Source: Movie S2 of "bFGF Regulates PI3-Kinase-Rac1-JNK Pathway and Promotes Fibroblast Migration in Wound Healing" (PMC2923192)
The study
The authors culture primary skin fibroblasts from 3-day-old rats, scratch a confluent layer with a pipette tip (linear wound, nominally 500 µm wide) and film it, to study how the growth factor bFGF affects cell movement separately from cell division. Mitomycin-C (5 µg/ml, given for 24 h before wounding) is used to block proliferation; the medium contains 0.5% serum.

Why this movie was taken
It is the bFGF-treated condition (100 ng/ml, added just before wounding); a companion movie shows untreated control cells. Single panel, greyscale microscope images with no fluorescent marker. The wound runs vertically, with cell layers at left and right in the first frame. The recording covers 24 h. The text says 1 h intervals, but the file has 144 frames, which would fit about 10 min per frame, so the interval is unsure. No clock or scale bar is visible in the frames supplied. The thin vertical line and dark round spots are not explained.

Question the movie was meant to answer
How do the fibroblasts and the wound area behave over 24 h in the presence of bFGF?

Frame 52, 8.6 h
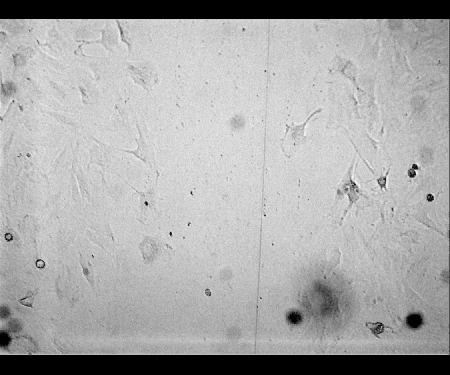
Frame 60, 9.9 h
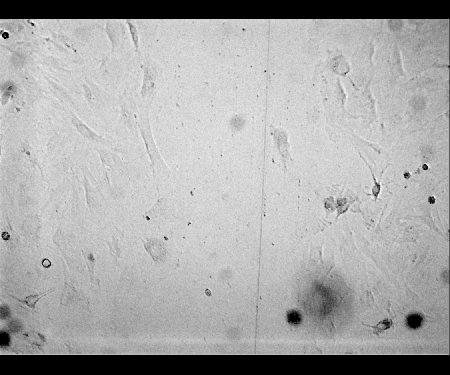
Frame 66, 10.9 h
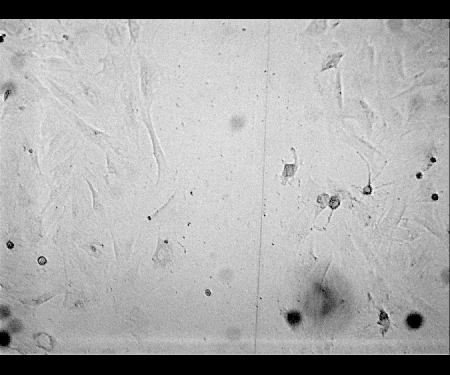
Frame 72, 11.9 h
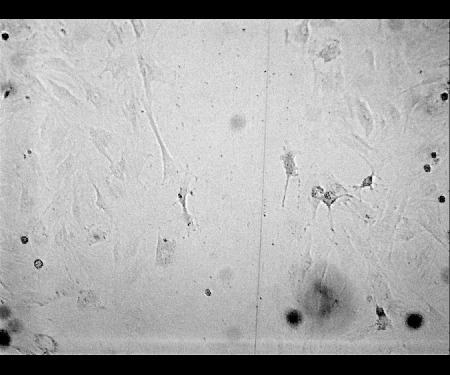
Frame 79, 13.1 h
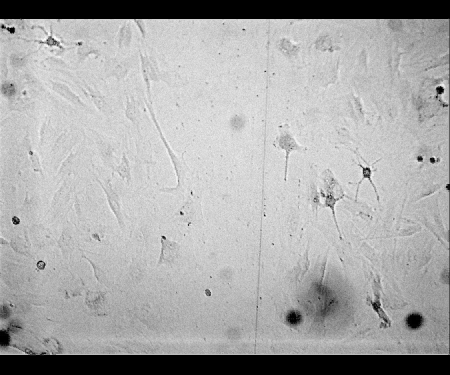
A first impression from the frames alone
A collapsed, star-shaped fibroblast migrates for about 11 h before it respreads. Seen: the cell shrinks to a small dark body on thin arms by about 8.2 h and is still compact at 18.5 h. Over that time it shifts toward and along the wound, by my rough estimate about a fifth of the original gap across it. It turns from many-armed to spindle (14.9 h), then to one trailing arm pointing away from the wound (17.1-17.8 h), and flattens into a wedge only at 19.1-19.8 h. Fibroblasts on flat plastic are usually described as crawling with a broad lamella. Inference: this cell pulls itself along by thin arms, a dendritic mode closer to migration in 3D matrix, so the stellate state is a migratory state and not simply injury. Passive carriage by a nearly invisible flat neighbour is the main alternative.

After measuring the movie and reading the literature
A shrunken, star-shaped fibroblast moves, then flattens again
A skin fibroblast that shrank to a small body on thin arms still moved about a fifth of the wound's width in ten hours before flattening again, but most similar star-shaped cells in the movies stayed almost in place, so the shape alone does not explain the movement.

Limits first. I could not show that arm extension precedes body movement: that test failed. No label shows membranes or actin. And 2 of 5 tracked star-shaped cells in the bFGF movie travelled, against 0 of 1 reliably tracked in the control.

Seen: a fibroblast at the right wound edge collapses between frames 47 and 48 to a small dark body on thin arms, stays compact for about ten hours, and flattens at about frames 113-124. It is one continuous cell. Its body moved 75.7 px net from frame 58 to 118, within 0.4 px for five tracker settings, while a fixed spot moved 0.3 px. The sideways shift is about 22% of the wound. With a 500 um wound and 10 min frames, both uncertain, that is about 15 um/h. A second cell collapsed, travelled 44 px in 16 frames trailing a long process and respread. Three others moved 6-13 px. In the untreated control a stellate cell moved 8 px in 38 frames while bending its arms. The star shape permits travel but does not ensure it, and collapse does not require bFGF.

Is the cell carried? A faint flat patch lies ahead of it, and for frames 82-89 an arm bead and a granule in the patch both shifted about 10 px left. I first read this as towing. Further tests went against it: the offset breaks at frame 90, body and granule steps are uncorrelated (-0.01 in x), and the body heads toward a fixed point nearly as reliably (94%, or 90% for a point in the wound) as toward the granule (97%). The distance to the granule fell from 48 to 11 px, so rigid carriage fails. Whether the arm grips the dish or a neighbour, and whether the patch is the cell's own lamella, is untested.

My preferred reading, an inference, is that this cell drew its body along its own arms. The source paper supports the form as compatible with migration: RhoA-depleted fibroblasts in bFGF are 'round with prominent dendritic processes' (Fig 4I) and close wounds at the control rate (Fig 4D). A spell of low RhoA is a plausible cause; it was not measured. Outside this paper, Nckap1-knockout fibroblasts move on a thin pseudopod on flat surfaces, and Rac1-null starfish-shaped fibroblasts migrate slowly.

What is left as new is small: a live record of one cell, with a shorter second, that was not knocked down and entered, travelled in and left this form. The reader's wider claim, that the stellate state is a migratory state, is only partly supported. Sparse membrane labelling with a RhoA activity reporter would decide.

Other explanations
(1) Towed or reeled by a moving flat neighbour: about 20%. For: a faint flat patch lies at the arm's end, body-granule distance falls 48 to 11 px over 79-110, and bead and granule both shift about 10 px left in 82-89; only 3 of 79 dark blobs (the set may include these two) moved so. Against: the bead-granule offset jumps 6 px at frame 90; body and granule steps are uncorrelated, also after smoothing (-0.19; 81% of shifted nulls as high); and 97% of steps toward the granule is little better than 94% toward a fixed point at its last position or 90% toward a fixed point in the wound. In 89-110 the granule went 8 px left while the body went 33. That the patch is another cell is by eye. (2) The patch is the cell's own faint lamella, so this is ordinary crawling with a dense body: about 15%. For: the respread sheet forms there (113-124). Against: a flat triangle was separate from the body at 57-66. (3) Non-fibroblast cell in primary skin culture: about 5%; it came from and returned to a flat form, but no marker. (4) Rigid passive carriage: under 5%, given the fourfold distance change. (5) Stitched tracks or drift: excluded.

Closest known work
Nearest: the source paper PMC2923192 (opened), Fig 4D,I: dendritic RhoA-knockdown fibroblasts, migration rate unchanged. Same: cell source, bFGF, wound, form. Differs: knockdown, a still, population rate. PMC7407199 (opened by keyword): Nckap1-knockout fibroblasts move on 2D with one thin pseudopod, pulling the large body along, compared with 3D migration. Same: thin-process movement on 2D; differs: knockout, not temporary. PMC3817791 (opened by keyword): Rac1-null starfish-shaped fibroblasts enter wounds slowly (6.5 against 33.4 um/h). Same: shape; differs: genetic, slow. PMC8187441 (opened by keyword): induced stem cells shrink and take neuron-like shapes on video; migration is not the subject. PMC8526483 (opened by keyword): FGF2 reduces podocyte processes and speeds scratch migration; different cell. PMC10881163 (abstract only): abrupt tail retractions in fibroblasts. Left as new: a live track of one cell, not knocked down, that enters this form, travels and respreads, with one shorter second example.

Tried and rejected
My first reading, towing or reeling by a flat neighbour, was lowered from 55% to 20%: fixed-point nulls (0.94, 0.90) nearly match the granule (0.97), step correlations are near zero and the bead-granule offset breaks at frame 90. My earlier statement that the paper does not show dendritic cells was wrong; Fig 4I does. Arm dipole against displacement: contradictory signs and undefined values. 'Stuck debris' was disturbed and is not a control; some seeds were lost; flat-neighbour centroids were unreliable; the second control stellate track jumps 8 px. The upper-left branched cell (6.3 px in 18 frames) lies at the frame edge and is counted among the non-travellers with caution: it is the fifth cell. The second left cell (4.1 px in 17 frames) may be the second mover re-collapsed, so I do not count it separately. A bFGF-specific effect cannot be judged from one movie per condition.

